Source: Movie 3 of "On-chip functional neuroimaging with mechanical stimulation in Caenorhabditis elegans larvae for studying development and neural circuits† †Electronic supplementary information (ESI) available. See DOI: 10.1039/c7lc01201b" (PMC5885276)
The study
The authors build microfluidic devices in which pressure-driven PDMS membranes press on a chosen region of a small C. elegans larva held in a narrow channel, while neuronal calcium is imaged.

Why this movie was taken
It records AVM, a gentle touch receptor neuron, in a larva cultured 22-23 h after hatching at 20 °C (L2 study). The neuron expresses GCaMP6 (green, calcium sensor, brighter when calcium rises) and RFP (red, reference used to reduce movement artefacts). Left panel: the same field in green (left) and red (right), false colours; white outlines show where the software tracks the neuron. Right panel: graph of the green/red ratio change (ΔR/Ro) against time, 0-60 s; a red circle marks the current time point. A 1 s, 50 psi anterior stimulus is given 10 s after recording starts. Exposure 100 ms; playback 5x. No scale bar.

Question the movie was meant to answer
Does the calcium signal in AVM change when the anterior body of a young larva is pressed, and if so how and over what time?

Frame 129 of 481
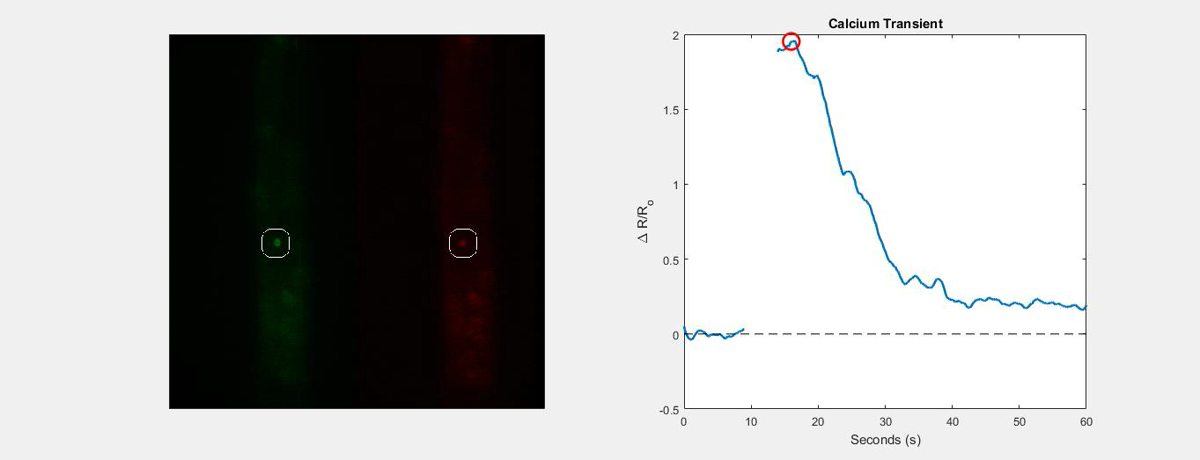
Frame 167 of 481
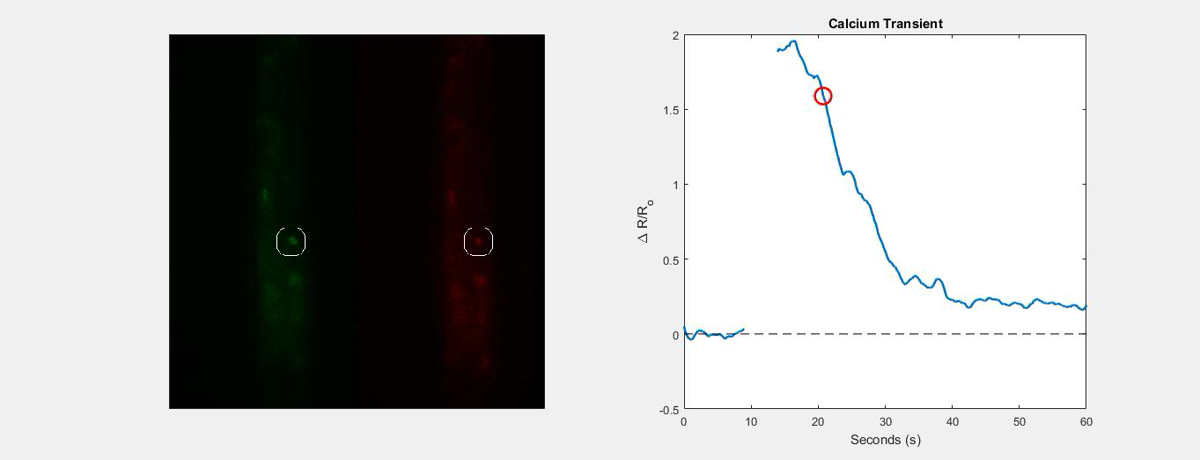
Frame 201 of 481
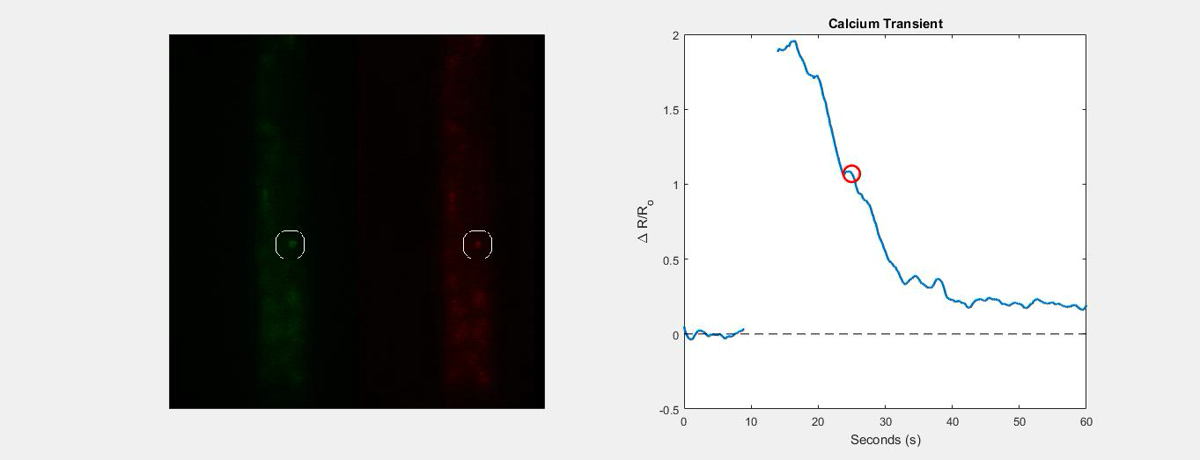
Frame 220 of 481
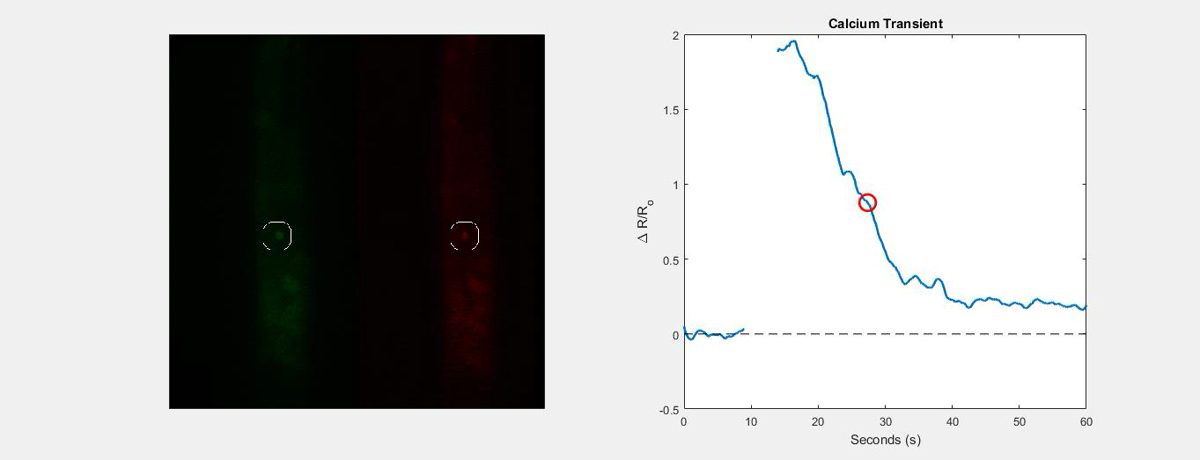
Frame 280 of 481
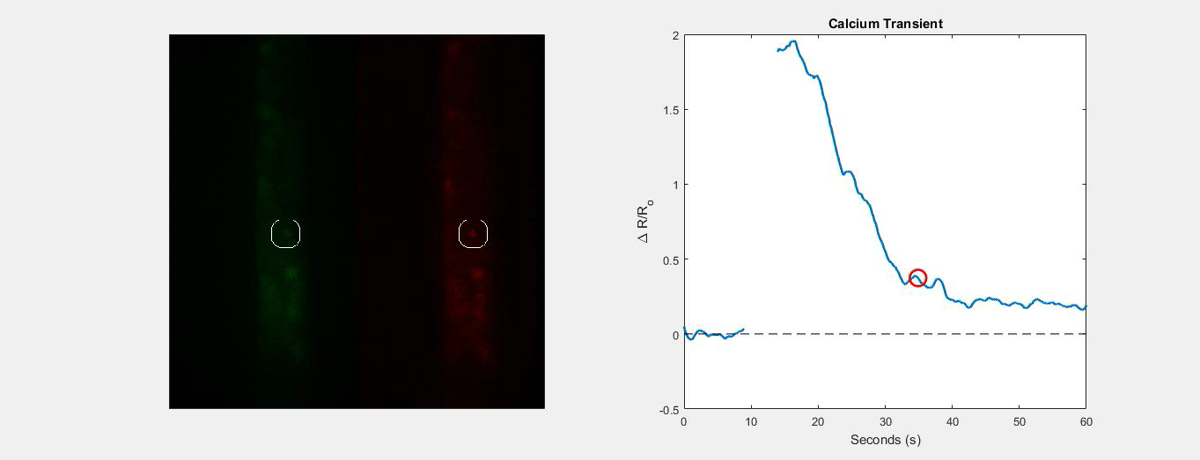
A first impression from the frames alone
AVM holds its calcium signal high for about 4 s after release, then the fall speeds up. The ratio sits near 1.9-1.95 from 14 to 16.5 s although the body was released near 12.4 s. It falls slowly to about 1.6 by 20.75 s, then fastest between about 21 and 23.6 s. Clearance by pumps alone should be fastest at the peak. Ongoing calcium entry or store release that later shuts off would give this shape. So would GCaMP6 near saturation or its cooperative binding, which would make the plateau partly a sensor effect. The cause is inference; the shape is seen.

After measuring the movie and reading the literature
Touch neuron's signal peaks after the press ends
In the one young worm filmed, a touch neuron's calcium signal kept rising for about 2 to 3 seconds after a hard press ended, stayed rounded near its top for a few seconds and then fell over about 15 seconds; why it does so was not tested, and similar delayed peaks are already plotted by the same group.

What would decide the cause, a lower-affinity sensor, graded pressure or channel mutants, cannot be run on these files. What follows is one AVM cell in one larva pressed once.

After the press ends, this cell's signal does not fall at once. The reader's values from the plotted ratio are right: near 1.95 until 16.5 s, then falling. But plotted points are missing from about 9 to 14 s, although the tracker lost the cell only for frames 87-102. Measuring the soma directly recovers the gap. The body was narrowed for about 2 s, 10.4-12.4 s. At 12.5 s the ratio change was 1.0 and by 15-16 s about 1.5. The rise holds in 7 of 7 measuring regions from 12.5 s, and in 6 of 7 from 13 s; red and surrounding tissue stay stable.

"Holds" is too strong. Raw green is flat to 18 s, but background-subtracted green is already falling (-0.144/s), clearly so in 4 of 7 regions. "Speeds up" is half right: ratio and background-subtracted green steepen, yet raw green does not clearly steepen in any of 7 regions, while red rises in all 7 during 20.5-24 s. Soma area in red also grows, so focus or shape drifted. The departure from exponential decay is nevertheless consistent (7 of 7).

Exponential clearance viewed through GCaMP6m's cooperative response fits as well as a logistic (RSS 13.1 and 13.0; exponential 37.6), if the sensor starts nearly full. Published work supports such distortion in this sensor family. This shows sufficiency only: calcium concentrations are not identifiable and one constrained fit did badly. A short further supply of calcium to the soma is still needed for the rise, by inference. Longer entry that shuts off remains possible, and the L2 average, still about 0.6 at 50 s (Fig. 5C), lasts longer than my clearance model would predict.

No other movie tests AVM. ALM at 20 psi and PVD at 45 psi show no multi-second plateau (0 of 2).

The paper plots related behaviour without discussing it: L2 AVM (Fig. 5C), L3 AVM with nearly the same delayed rounded peak (Fig. S3B) and L4 AVM staying high (Fig. S3D). The group's adult study described a peak shortly after stimulus end, slow decline and a delay-time measure. What is left as new is the recovered early segment and decay curvature in one cell, of minor interest.

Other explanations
1. Ongoing entry or store release that later shuts off (the reader's first option), about 25%. For: measured post-release rise; long population AVM traces in L2 and L4. Against: raw green shows no distinct break at 21 s in 7 of 7 ROIs; sensor model suffices. Untested genetically.
2. Measurement effects (smoothing, background, red-channel drift, focus), about 12% for the shoulder; they probably produce much of the abrupt ratio step near 21 s. For: red rises 20.5-24 s in 7 of 7 ROIs; soma area grows 26 to 33 px. Against: rise and non-exponential shape persist in 7 of 7 ROIs.
3. Saturable pumping giving a near-linear fall, about 8%: linear ramp nearly equals the logistic from 16.5 s (RSS 13.3 vs 12.5).

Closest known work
PMC5575793 (opened by passages) is nearest: same group, adult AVM, GCaMP6m, pneumatic press. It says traces reach a maximum shortly after the stimulus ends then slowly decline, defines delay time (stimulus end to maximum) and half-life, and reports less sustained responses at lower pressure. Same: post-offset peak and slow decline. Differs: adults; I found no decay-curvature or sensor analysis in the passages read. Left as new: only the recovered 12.5-14 s segment and the decay curvature in one L2 cell.
PMC5138832 (opened by passages): GCaMP cooperativity and time-course distortion; not worm touch neurons.
PMC7720847 (opened by passages): multimodal interneuron work; no AVM decay analysis found.
PMC6401061 (not opened, search opening only): EGL-19-dependent regenerative depolarisation in ASEL; a lead only.

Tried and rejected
Clipping: none. Repeated frames: none. Refocus/bleaching as cause of the rise: red and tissue ratio stable, rise survives starting at 13 s in 6 of 7 ROIs. Saturation alone as cause of the rise: inadequate. Strict plateau: rejected, net green already declines at 14.5-18 s in 4 of 7 ROIs. Abrupt speed-up near 21 s as a calcium event: not supported by raw green in 7 of 7 ROIs. First two outline searches included the figure margin and were discarded. Positive control: Movie 1 photometry recovers its prompt transient near 11.4 s, although many frames were dropped by the outline filter.

